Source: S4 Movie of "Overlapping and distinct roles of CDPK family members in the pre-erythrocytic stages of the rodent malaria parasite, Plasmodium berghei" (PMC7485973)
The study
The authors tag individual parasite kinases with an auxin-inducible degron (AID-HA), in parasites that express the plant auxin receptor OsTIR1. Adding auxin (IAA) is meant to send the tagged protein for degradation. They then examine sporozoites, the stage taken from mosquito salivary glands that infects the liver, and later liver stages.

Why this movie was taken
It is one of a set of live motility recordings of sporozoites, each line filmed with IAA or with vehicle. Here the sporozoites carry CDPK1-aid-HA and express CFP (cyan), which makes the parasites visible; it does not report CDPK1 or calcium. They were incubated with 500 µM IAA for 90 min at room temperature, spun onto an optical-bottom well and filmed at 37°C on a confocal microscope with a 20x objective. Single panel; the methods give 90 frames at 1 frame per second (the file has 91). No clock or scale bar is visible in the frames supplied.

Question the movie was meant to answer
How do these IAA-treated sporozoites behave on the substrate, in terms of attachment and any pattern of movement?

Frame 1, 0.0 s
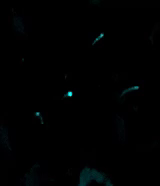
The cells here are salivary-gland sporozoites, slender polarised parasites that must glide through skin and into the liver. In other work, calcium signals make the apical end secrete TRAP-family adhesins from micronemes. Myosin A, anchored in the inner membrane complex, then pulls short actin filaments and their linked adhesins rearward, driving the cell forward. On a flat surface the curved body usually turns this into circles at about 1-2 µm/s, provided adhesions form at the front and release at the rear. CDPK1 could act at secretion or at the motor, since it phosphorylates the motor-complex proteins GAP45 and MTIP in vitro. The IAA treatment should deplete it, though CFP cannot confirm that, so the test is whether these cells still attach and glide.

At this moment four sporozoites are clearly resolved and well separated. One shows the typical crescent and another is straighter, both lying largely in the focal plane. The other two show a compact bright end with a faint, short tail, probably because the body is tilted and held at one end; a rounded or damaged cell is also possible. The large hazy shapes are probably out-of-focus parasites or gland debris. A single frame cannot separate firm attachment from settling, nor show movement or which end is apical.

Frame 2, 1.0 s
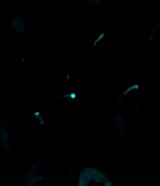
The brightest sporozoite is moving, but so far this looks more like swinging about one end than gliding. Its compact end shifts by most of its own width between two frames, while the tip of its faint tail stays nearly in place, so the body straightens and lengthens in projection. A cell whose adhesion holds at one end while the rest flexes or tilts would do this. The motor could be pulling on that single contact, or the free end could simply be swaying in the medium. The change makes a rigid, rounded dead cell less likely.

The other three sporozoites shift only slightly, and none advances along its own length. In the study's vehicle-treated recording of the same line, a gliding sporozoite covers about one body length of its circle between consecutive frames, so a comparable glide would already be plain here. For a 10 µm body and 1 s frames that would be about 10 µm/s, well above the 1-2 µm/s reported on glass (PMC12884444). The true interval is therefore probably longer, and body lengths per frame are the safer measure. A pause remains possible after one interval; repeated return to the same spot would point to tethering.

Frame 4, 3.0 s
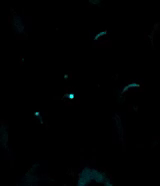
The sporozoites keep changing pose, and none has travelled along its own arc. The upper, straighter cell changes most: over two frames its lower end swings up by about 0.4 body lengths while its other end shifts by half as much, and the body becomes a crescent. That is no glide: a sporozoite in the vehicle-treated recording covers about two body lengths of its circle in two frames, front and rear alike. A curved body rolling or flexing about a loose contact fits better, and so does rolling without any contact. The crescent to its right also becomes more curved and evenly in focus, with only slight extension at one tip, so it may be settling flatter or turning about its long axis.

The brightest cell's compact end moves back toward its tail, reversing its earlier shift, which favours swaying over gliding. The fourth cell holds position. Adhesion turnover could be limiting while the motor stays active, but passive motion would look the same over so short a time.

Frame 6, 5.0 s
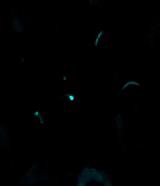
The sporozoites are still turning and rolling in place rather than gliding. The upper one reverses its last movement: it foreshortens for a moment, as if rolling or tilting, then its lower end swings back down by about 0.4 body lengths, nearly all between two frames, while the upper tip shifts less. The reversal argues against the start of a glide, and even this quick swing covers less than half of what a vehicle-treated glider covers per frame. A body pivoting on one remaining adhesion would fit, but so would a loose cell turning in the medium.

The crescent flattens, then arches again with both tips almost in place. A stiff, curved body rolling about its long axis would alternate between straight and arched like this, which fits better than simple settling. The brightest cell's compact end shifts sideways a little, and the fourth stays anchored as its tail comes into better focus. These unlike movements make a shared flow unlikely, but leave Brownian swaying fully possible. Untreated sporozoites can also wave from one attached end (PMC8557484), so waving alone would not mark CDPK1 loss.

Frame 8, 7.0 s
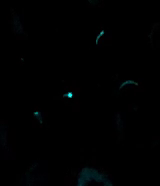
The sporozoites are still mostly swinging in place. The brightest cell's compact end moves by over half its own width toward the upper cell, mostly in the first second, while the faint tail tip stays close to its earlier position and the body between them straightens. This repeats the swing seen at 1 s; it would fit a tether, though which end is held remains unclear. The upper cell draws its lower end up, partly re-extends and bends again, and its upper end brightens, probably because it tilts toward the optical axis.

The crescent differs: its left tip and crest shift the same way by about a tenth of a body length, while its right tip barely moves. The whole field drifts slowly in that direction, as the fourth cell shows, but that accounts for only about a fifth of the shift. It is not convincing gliding: a vehicle-treated sporozoite covers about two body lengths in two frames, and here the leading tip does not follow the arc downward. Sideways slip or rolling fits better. The fourth cell, moving only with the field, is the one sporozoite clearly fixed to the substrate; firm attachment of the others is not yet shown.

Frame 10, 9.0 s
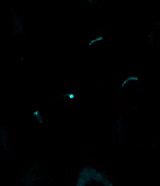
The upper sporozoite now turns by about a third of a right angle and shifts its whole body, so it is not held at the end I took to be fixed. Its lower end sweeps sideways through both seconds while its upper end drops, each by about half the body length. The body looks thicker and shorter midway, as if rolling, then extends again. A glide would carry the lower tip onward along the arc, but here it swings outward, so this is rotation with slip.

The crescent's small shift last time now looks like part of a turn: its supposed leading tip lifts sharply in the last second, while the other tip moves less. It turns in the opposite sense to the upper cell, which makes simple flow unlikely. The brightest cell's compact end shifts slightly and the fourth stays anchored. Because both ends of the upper cell are displaced, it need have no firm contact at all. Passive tumbling close to the substrate fits at least as well as motor force acting on a few poorly coordinated adhesions.

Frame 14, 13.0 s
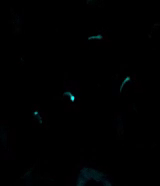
The crescent makes the movement most like gliding so far, but it is small and partly a tilt. Over four seconds its lower tip moves about a quarter of a body length along the arc and its upper tip follows by about half, while the middle keeps close to the path it already occupied. In the same number of frames a vehicle-treated sporozoite completes roughly a full circle, more than three body lengths, so this is far below normal gliding. Progress is also uneven: the lower tip slips back around 11 s, and much of the upper tip's final shift comes as the body shortens and brightens at its rear, as a rising end would make it. A brief motor pull remains possible, but random rocking of a loosely held cell could give the same net step.

The upper sporozoite still rocks: its left end rises while its right end dips and returns. The brightest cell's tail comes into focus as a curved body and its compact end elongates, as a tilted, intact sporozoite lowering toward the substrate might. The fourth remains anchored.

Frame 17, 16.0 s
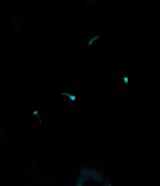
The crescent tips up onto one end, so its short advance along the arc did not continue. By 15 s the lower tip, which had been leading, draws up toward the upper end until the body is one compact bright spot, while the upper end stays within about a quarter of a body length. CFP along an upright body would stack into such a spot, and the signal is gathered there rather than lost. This supports reading compact cells as tilted rather than rounded, and suggests that the brightening at 13 s was the tilt beginning. An adhesion at the upper end could hold the cell while the rest lifts, but a cell with no adhesion, tumbling beside the substrate, would look the same.

The upper sporozoite drops its left end by about 0.4 body lengths, reversing its last rise, with the right end moving less. The brightest cell's compact end swings up and back while its tail tip stays put, so the lowering I proposed has not continued. The fourth stays anchored. Sustained gliding is absent; loose attachment and no attachment both remain open for the moving cells.

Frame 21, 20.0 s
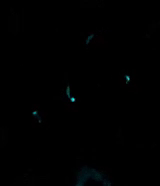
The brightest sporozoite now pivots around its compact end, so my suggestion that its steadier tail tip might be the tether looks wrong. Over four seconds the tail swings by roughly 45°, fastest between 17 and 18 s, then extends into a longer arc, while the compact end shifts by less than its own width. A contact beneath the compact end would give this swing without gliding. The round spot and slender tail now meet at a narrow junction, so a swollen end or two touching parasites also remain possible.

The crescent stays upright until about 18 s, then starts to tip over close to the same place; at 20 s it is a short curve, still less than half its flat length in projection. It may be held at one end, but an unattached cell that has drifted little would also tip back. The upper cell's right end moves inward by about 0.4 body lengths, its left end moves less, and its CFP fades, probably as it tilts out of focus. The fourth remains anchored. These changes are pivots and tilts in three dimensions, not travel along the arc; whether a contact, the motor or passive motion controls them remains unresolved.

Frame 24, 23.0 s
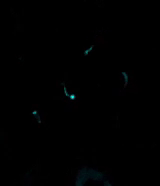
The upper sporozoite now leaves its spot, with both ends displaced the same way by about 0.7-0.9 body lengths over three seconds, at a fairly even pace. Its lower end leads and the rear follows, so a burst of motor-driven gliding is possible. However, at about a quarter of a body length per frame it moves at only a quarter of the rate of a vehicle-treated glider, and the body slips sideways off its own axis and turns steeper, then shallower again, as a loose cell carried along might. The fourth cell stays anchored, which argues against whole-field drift but not local movement of a detached cell. Its next path should decide.

The crescent unfolds from its short, bright form into a long, dimmer arc, first extending its upper end and then its lower tip. This fits a tilted body swinging back into the focal plane rather than travelling; whether it regains contact cannot be seen. The brightest cell's compact end rises by about two-thirds of its width while the tail spreads outward, so its pivot is not fully fixed. The thin, kinked junction keeps two touching parasites possible.

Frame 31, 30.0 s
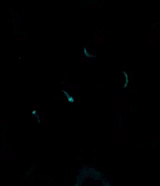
The crescent now shifts back and forth along its own axis over one small area. After finishing its unfolding it moves up by about an eighth of a body length from 24 to 26 s, then back down by about a quarter between 28 and 30 s; the anchored fourth cell rules out fast field drift. In other work, back-and-forth "patch gliding" over a single adhesion occurs in wild-type and TRAP-deficient sporozoites, but it is typical of haemolymph sporozoites and reaches higher peak speeds than productive gliding (PMC8557484). This crescent came from salivary glands and moves at only about a tenth of a body length per frame, where a vehicle-treated glider covers a whole one. Patch gliding therefore fits poorly, and passive shifting of an elongated body, easiest along its long axis, is the simpler reading.

The upper sporozoite's burst did not become a glide: it turns through upright-looking poses, opens into a crescent by 28 s and stays within a body length of where it was. Loose tumbling now fits its earlier run better.

The brightest cell's round end dims, broadens and becomes continuous with a straightening tail at 26 s, as an upright, bent body tipping over would. The gap at 25 s keeps two touching parasites possible.

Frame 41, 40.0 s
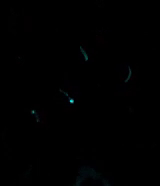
The crescent shifts a little along its arc, then turns. Up to 33 s its lower tip rises by about a quarter of a body length while the upper tip moves far less, so the body shortens in projection, as tilting would make it. As it starts to lengthen again the two ends have moved by similar amounts, so there is some real displacement, but it took four frames in which a vehicle-treated glider would round a full circle. After that the upper tip swings outward and the body rotates against its own curve, the opposite of a glide. No new frontal adhesion sustains the path, and rocking of a loose cell explains the step without motor force.

The upper sporozoite turns flat, shortens, stands up as a compact bright spot at 36-37 s with a faint tail, then swings into the focal plane as a nearly straight rod by 40 s. A curved cell seen edge-on would look straight, so it is probably rolling as well. It briefly matches the brightest cell's shape, which strengthens the reading of compact ends as upright portions of intact sporozoites.

The brightest cell's round end is compact again, so its tipping over did not last. Its tail wags around that end, and the fourth cell stays anchored.

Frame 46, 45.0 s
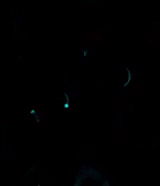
The crescent slips back along its arc, reversing its 30-34 s advance. Over five seconds its lower tip moves down by about a quarter of a body length, while its upper tip moves less and fades briefly at 44 s. That is about a twentieth of a body length per frame, against about one for a vehicle-treated glider. Such slow, reversing steps need no motor; passive rocking of a loose cell fits, and weak motor pulling cannot be excluded.

The upper sporozoite stands up again. Its upper part fades first while the lower end brightens, then the body shortens to a compact spot that dims by 45 s, with the lower end drawn inward. It is probably tilting and rising out of focus, so either its contact is loose or it has detached.

The brightest cell turns by about 40°, its compact end shifting by over one width, mainly from 42 to 44 s, as its tail tip swings the opposite way. The compact end is therefore not the fixed tether I proposed. Its smoothly joined tail favours one bent parasite. The fourth stays anchored.

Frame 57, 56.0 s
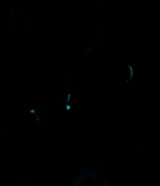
The crescent makes one quick step along its arc and then stalls. It shortens in projection until 49 s, as if one end lifts, then both tips shift upward by a fifth to a quarter of a body length between two frames. It re-extends and stays near its new position to 56 s. Even this quick step is about a quarter of what a vehicle-treated glider makes in every frame, and it is not repeated. A brief motor pull or release of a rear adhesion could produce it; so could passive slip of a lifted body. It resembles the earlier back-and-forth steps, without sustained gliding.

The upper sporozoite leaves the focal plane altogether at 46-48 s, returns about 0.6 body lengths away as a short, straight rod that is sharpest at 51 s, then fades again and is barely detectable to 56 s. A curved cell looks straight when seen edge-on, so it is probably rolling as well as rising and sinking. Detachment is now the likelier reading, though a slack tether could still hold it nearby.

The brightest cell's compact end rocks sideways by about its own width, while its tail swings over and its bend reverses, suggesting that a curved body is rolling. The dark gap at 56 s reopens the two-parasite reading. The fourth stays anchored.

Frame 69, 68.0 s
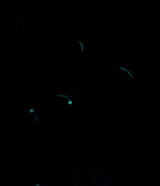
The crescent shifts and turns along its arc but does not sustain it. By 60 s its lower end retracts and dims, probably lifting, and by 61 s that end is back in view while the upper tip extends inward along the curve. The images at 62 and 63 s repeat those at 60 and 61 s, so the apparent second retraction is not an event. By 64 s the upper tip has moved by about half a body length but the lower end by only about a sixth, so most of the change is turning and unfolding rather than advance of the whole body. After that the upper tip falls back by a quarter of a body length as the body flattens and pivots. Passive rolling explains this well; a short motor pull that loses its grip remains possible.

The upper sporozoite is almost out of focus until 59 s, returns as a crescent by 64 s and, after dimming, at 68 s. These excursions in depth make a free or very slackly held cell likely.

The brightest cell's tail swings by roughly 65° while its round end shifts over one width. The exposed tail is now nearly crescent-length, which weakens my explanation of an upright end and favours a swollen end or a second parasite. The fourth stays anchored.

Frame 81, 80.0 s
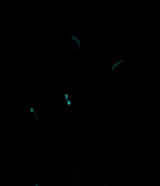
The crescent rolls and rotates through about 75° while shifting, rather than gliding. From 68 to 74 s its left tip moves about half a body length, but the rear swings up off the old track at the same time, so the body has already turned by more than 40° and looks straight at 73-74 s. A curved sporozoite looks straight when seen edge-on, so it is probably not lying flat on its adhesions. The left tip then stays almost in place while the other end keeps swinging up, foreshortening around 78 s, and the body is arched again by 80 s. One end may be held for those few seconds, but a free body turning in the medium would pass through the same poses.

The brightest object now looks like two parasites. From 68 to 74 s the tail condenses into its own bright spot, separate from the round one, and it remains a separate spot, with a thin bridge to the round one, at 80 s. A slender sporozoite standing up against a partner would do this. My earlier readings of one bent, tethered cell therefore look wrong; the partner may be upright or rounded.

The upper sporozoite wobbles as a dim, slightly defocused crescent within about half a body length, and the fourth stays anchored.

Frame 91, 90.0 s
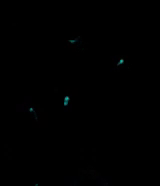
The crescent leaves its flat pose again and ends the movie standing on one end, so its last shift did not become a glide. Its lower end draws up from 80 to 83 s, and by 84-85 s the CFP is stacked into a bright spot near the former upper tip, with a short tail that persists to 90 s. One adhesion may hold it, but a free body tilting beside the substrate would look alike.

The bright pair closes from about half a body length apart to one compact mass by 85 s, turns together and shows two lobes again by 90 s. Two adhering parasites still fit best, though one arched cell with both ends raised could look similar. The upper sporozoite rotates into a straight rod by 84-85 s, then shortens and brightens at 89 s as it tilts up. The fourth stays anchored.

Over as many frames, the vehicle-treated sporozoite of this line completes about 23 circles, while none of these cells completes one. Allowing for field drift and the repeated frames, the crescent and the upper cell move as random walks, with no memory of direction from one frame to the next. With their tumbling in depth, this looks like cells floating loosely at the substrate, so the main loss may be stable attachment as much as forward movement. How CDPK1 loss would cause this is not shown.

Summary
Sporozoites glide when adhesins secreted at the front grip the substrate, myosin A drives actin-linked adhesins rearward, and the rear lets go. On a flat surface this makes circles. Here none does. The crescent shifts briefly along its arc (9-13, 24-34 and 49-50 s), stands on end (15-18 and 84-90 s), and rolls and turns through about 75° (68-80 s). The upper sporozoite moves off at 20-23 s, then tumbles, leaving focus at 46-48 s and nearly so at 53-59 s. After allowing for field drift, both move as random walks: spread grows in proportion to time, steps keep no direction, and there is no sign of confinement by a tether. The brightest object is probably two adhering parasites that turn together. The fourth cell holds one pose and moves only with the slowly drifting field (over half its visible length in 90 s).

Two limits apply. The images at 62-63 s repeat 60-61 s. And vehicle-treated gliders cover about one body length per frame, about 10 µm/s if frames are 1 s apart, against 1-2 µm/s on glass in other work (PMC12884444). The true interval is probably longer, so rates are safest in body lengths per frame.

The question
Largely answered for these cells. Only one sporozoite is clearly fixed (0-90 s). The crescent and upper cell tumble close to the substrate without circling or sustained travel, most like floating or very loosely held cells; the pair pivots. The vehicle recording of the same line shows one sporozoite circling about 23 times, and an IAA-treated OsTIR1 parental sporozoite also circles, so IAA alone does not abolish gliding. That links the defect to the tagged kinase line treated with IAA, but with four or five parasites against one glider per control, and no evidence of depletion here, it is suggestive. An earlier study found P. berghei CDPK1 dispensable in pre-erythrocytic stages using a conditional knockout (PMC3827138), so a role in sporozoite gliding needs independent proof.

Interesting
1. The moving cells repeatedly stand on end, roll edge-on and leave the focal plane (15-18, 46-59, 73-74 and 84-90 s). The poses are fairly certain; lost adhesion is the likely cause, perhaps from poor adhesin secretion, which is a guess. Interference reflection or TIRF microscopy would show whether any contact remains, and a TRAP secretion assay with and without IAA would test the cause.

2. The crescent and upper cell end about 1.4 body lengths from where they began, in different directions, after drift correction. Their random steps match passive motion, though a short motor pull, for instance at 20-23 s, cannot be excluded. Cytochalasin D or immotile parasites filmed at a known interval would separate them.

3. The fixed fourth cell differs from its restless neighbours. It could be dead, strongly adherent, or differently depleted. Its fixed pose is clear, the explanation is a guess. A viability dye, followed by HA staining of the same filmed cells, would test whether remaining CDPK1 predicts behaviour.

